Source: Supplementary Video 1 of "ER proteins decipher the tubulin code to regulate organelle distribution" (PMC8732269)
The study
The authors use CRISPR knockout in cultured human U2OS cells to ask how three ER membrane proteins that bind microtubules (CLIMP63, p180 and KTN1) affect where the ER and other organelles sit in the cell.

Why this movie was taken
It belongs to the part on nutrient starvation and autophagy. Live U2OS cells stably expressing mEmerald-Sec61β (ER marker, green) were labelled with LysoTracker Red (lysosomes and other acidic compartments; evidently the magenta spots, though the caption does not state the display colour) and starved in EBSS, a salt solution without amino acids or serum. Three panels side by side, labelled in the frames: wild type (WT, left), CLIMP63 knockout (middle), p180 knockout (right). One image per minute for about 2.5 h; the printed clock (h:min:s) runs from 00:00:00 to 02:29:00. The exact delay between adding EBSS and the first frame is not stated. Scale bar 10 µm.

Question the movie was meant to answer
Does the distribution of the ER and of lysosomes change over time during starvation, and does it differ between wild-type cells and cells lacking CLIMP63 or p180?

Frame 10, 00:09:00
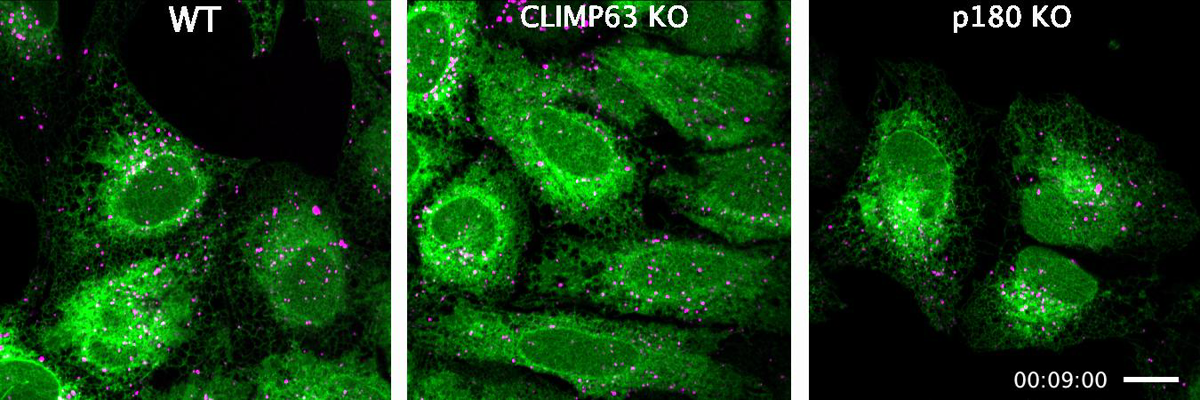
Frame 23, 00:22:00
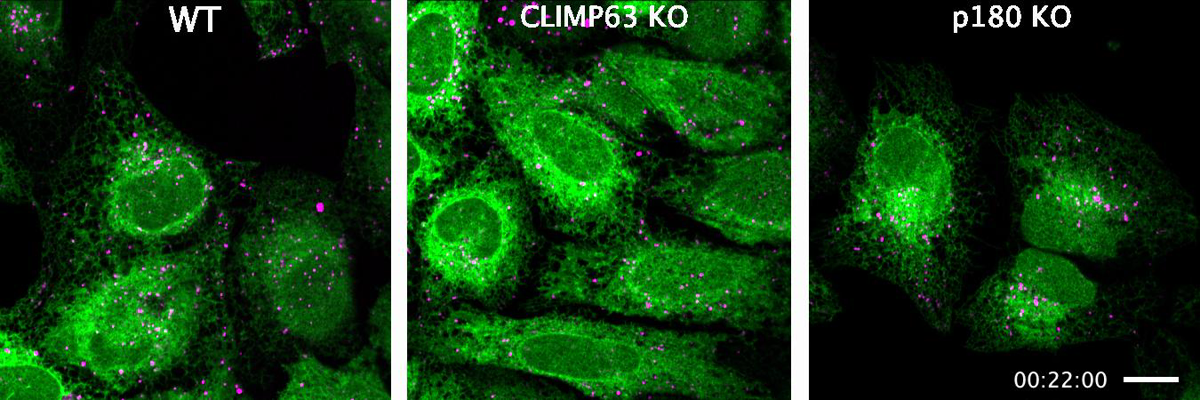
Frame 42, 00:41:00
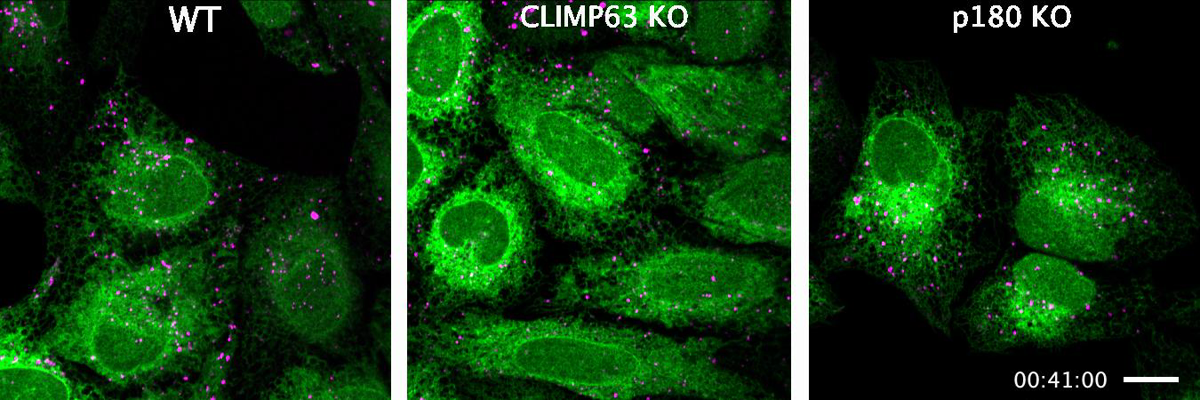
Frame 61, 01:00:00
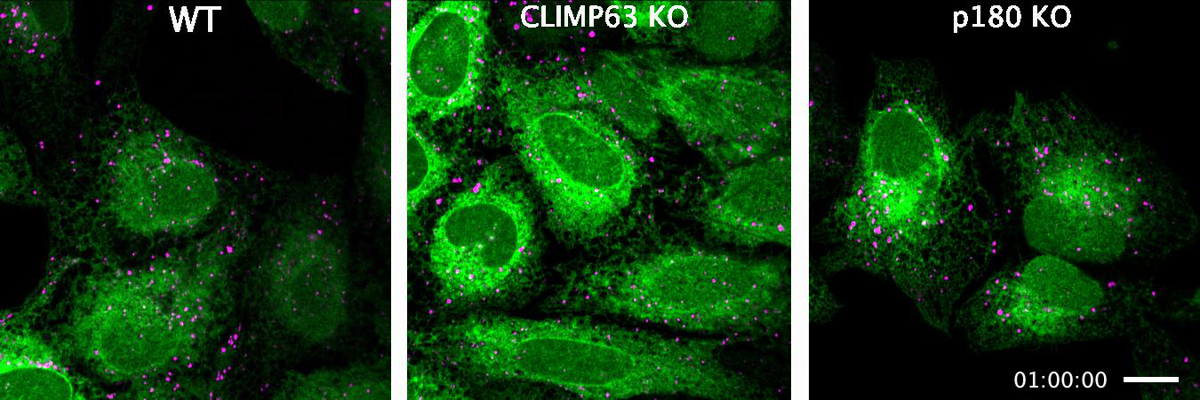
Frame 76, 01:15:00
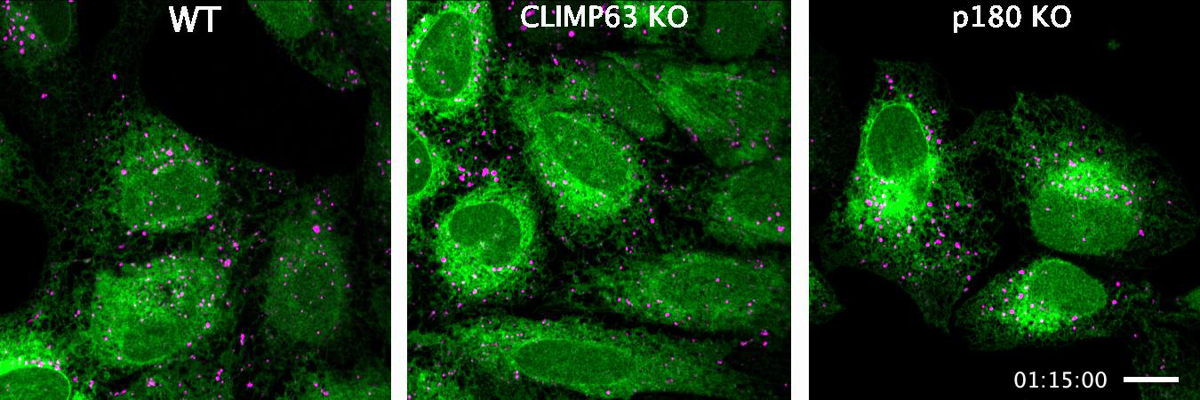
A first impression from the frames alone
A patch of faint fine puncta persists, and bright lysosomes later occupy about the same place. Around 00:29–00:59 a patch a few micrometres wide contains many small, pale puncta, dimmer than ordinary LysoTracker spots and close to ER tubules. By about 01:03–01:08 a group of bright, larger LysoTracker spots lies in about the same place, and it loosens by 01:12–01:15. The notes do not describe this sequence. One reading is local maturation: weakly acidic vesicles (endosomes, macropinosomes or young autolysosomes) form near ER, then acidify or fuse with lysosomes. Alternatively, bright lysosomes simply arrived from elsewhere, or small vesicles came into focus. If it is maturation, a fixed peripheral ER site would be making acidic compartments rather than sending material inward.

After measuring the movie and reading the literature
A bright lysosome clump moves into a faint patch
In one starved-cell movie, the largest bright lysosome clump seen in a patch of faint spots did not form there: it can be followed minute by minute moving in from outside, although the origin of the smaller bright spots is unsettled.

What cannot be tested comes first. There is one patch in one movie, one displayed plane, one dye and one frame per minute. LysoTracker brightness mixes acidity, size and focus, so no maturation step can be measured. 

The sequence itself is real. Between the upper and lower wild-type cells a patch about 6 µm wide holds weak LysoTracker puncta among fine ER from about frame 28 into the 60s. Weak streaks lie nearby by frames 18-22, and ordinary bright lysosomes occupy the patch or its edge throughout. Bright signal roughly doubles at frames 62-73, then falls. 

The largest bright clump did not form there. This one object (1 of 1 followed) is already fully bright at the edge of the lower cell's dense ER at frames 44-48. It jumps 3.3 µm between frames 48 and 49, with no comparable candidate nearby, creeps on, and enters the patch at frames 62-65. The kymograph shows a diagonal path with one gap at that jump. Net displacement is 14 µm in 21 min, without brightening on the way. Pale puncta are still beside it at frames 67-75. This is the outcome the first reader listed first as refuting the idea. 

The smaller bright spots are not settled. With the clump removed, the patch still gains summed brightness at frames 68-76. Linking 25 bright spot-timepoints backwards leads outside more often than shuffled frames do (8 of 25 against 1.7 at a 7 px reach, 15 against 4.7 at 10 px), but at 5 px most are lost and 7 of 25 end at a dim spot inside. Injected puncta that brighten strongly would have been noticed; two brightening weakly would not. Faint spots fall slightly as bright ones rise between frames 54 and 70. Green signal rises too, so focus or thickness may contribute. A minor local contribution is therefore possible, at about one in four. 

Other hazy patches in the three panels (178 patch-timepoints) do not predict later bright lysosomes. 

Lysosomes redistributing outward later in starvation is the source paper's population result. A study in other cells asked the same question and favoured transport of acidic vesicles to the periphery. What remains new is a single example. The observation stands; the fixed maturation site is not supported as the source of the main clump; motor transport is inferred. Interest is low.

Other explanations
1) In-place maturation/acidification of faint puncta. For: same place; late rise not due to the clump; faint-down, bright-up change at frames 54-70; some dim-inside links. Against: the largest object entered from outside; strong brightening of five injected puncta would have given 5.8-8.0 very bright spots, seen 2.2-3.3; two injected puncta at amplitude 180 gave 4.6, seen 2.7. Weak brightening cannot be told apart: two puncta at amplitude 100 gave faint 6.5 to 3.9, bright 3.7 to 7.3, very bright 2.0 to 2.9. About 0.05 as main cause, 0.25 as a minor contribution. 
2) Focus or thickness change. For: green rises about 33 to 38-40 with non-bright magenta (8-9 to 9-10); one displayed plane per minute. Against: cannot make a 14 µm track. About 0.4 as contributor, 0.03 as main cause. 
3) Faint puncta as noise or bleed-through only. For: their fine-scale magenta-green correlation (0.02-0.46) overlaps other ER areas (0.20-0.66). Against: the group persists for tens of frames. Dim, small or out-of-focus acidic vesicles plus some bleed-through are likeliest (0.7), but unidentified. 
4) Clump break-up. For: it loosens at frames 66-75 and could add smaller bright spots. Not separately tested; about 0.4 as contributor. 
5) Fusion at the site after arrival. Not excluded; about 0.1.

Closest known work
Nearest, opened (passages): PMC8732932, live imaging of LC3 and synuclein vesicles in HEK293T cells and astrocytes. It asks the same question, peripheral acidification or transport, and favours central acidification followed by outward transport. Same: an acidic compartment moving outward. Different: cells, probes, no LysoTracker/EBSS ER patch. Left as new here: only one individual example. 
PMC8732269 (source, opened): same cells and treatment, population redistribution, no single-clump track. 
Search openings only, not opened: PMC3240744 and PMC9452499 (Arl8, SKIP, bidirectional lysosome transport); PMC8302662 (ER tubules and axonal lysosome transport); PMC9806675 (starvation tethers endosomal tubules to ER subregions, nearest to the maturation idea); PMC12864862 (says perinuclear lysosomes are more acidic than peripheral ones).

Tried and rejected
Strong in-place brightening as main cause: rejected. Weak in-place brightening of a few puncta: could not be rejected. My first claim that faint spots do not decline was too broad: it depends on the window (a check against) and is withdrawn. General rule that haze patches gain bright lysosomes: not found; against this, the WT mean is slightly higher than matched (7.46 against 5.53), though fewer than half the patches exceed theirs. Panel-wide brightness change: bright-spot counts 151-193 from frame 43 to 76 with no matching rise. Bleed-through test: not distinctive. Early automatic back-track: wrong object, corrected.

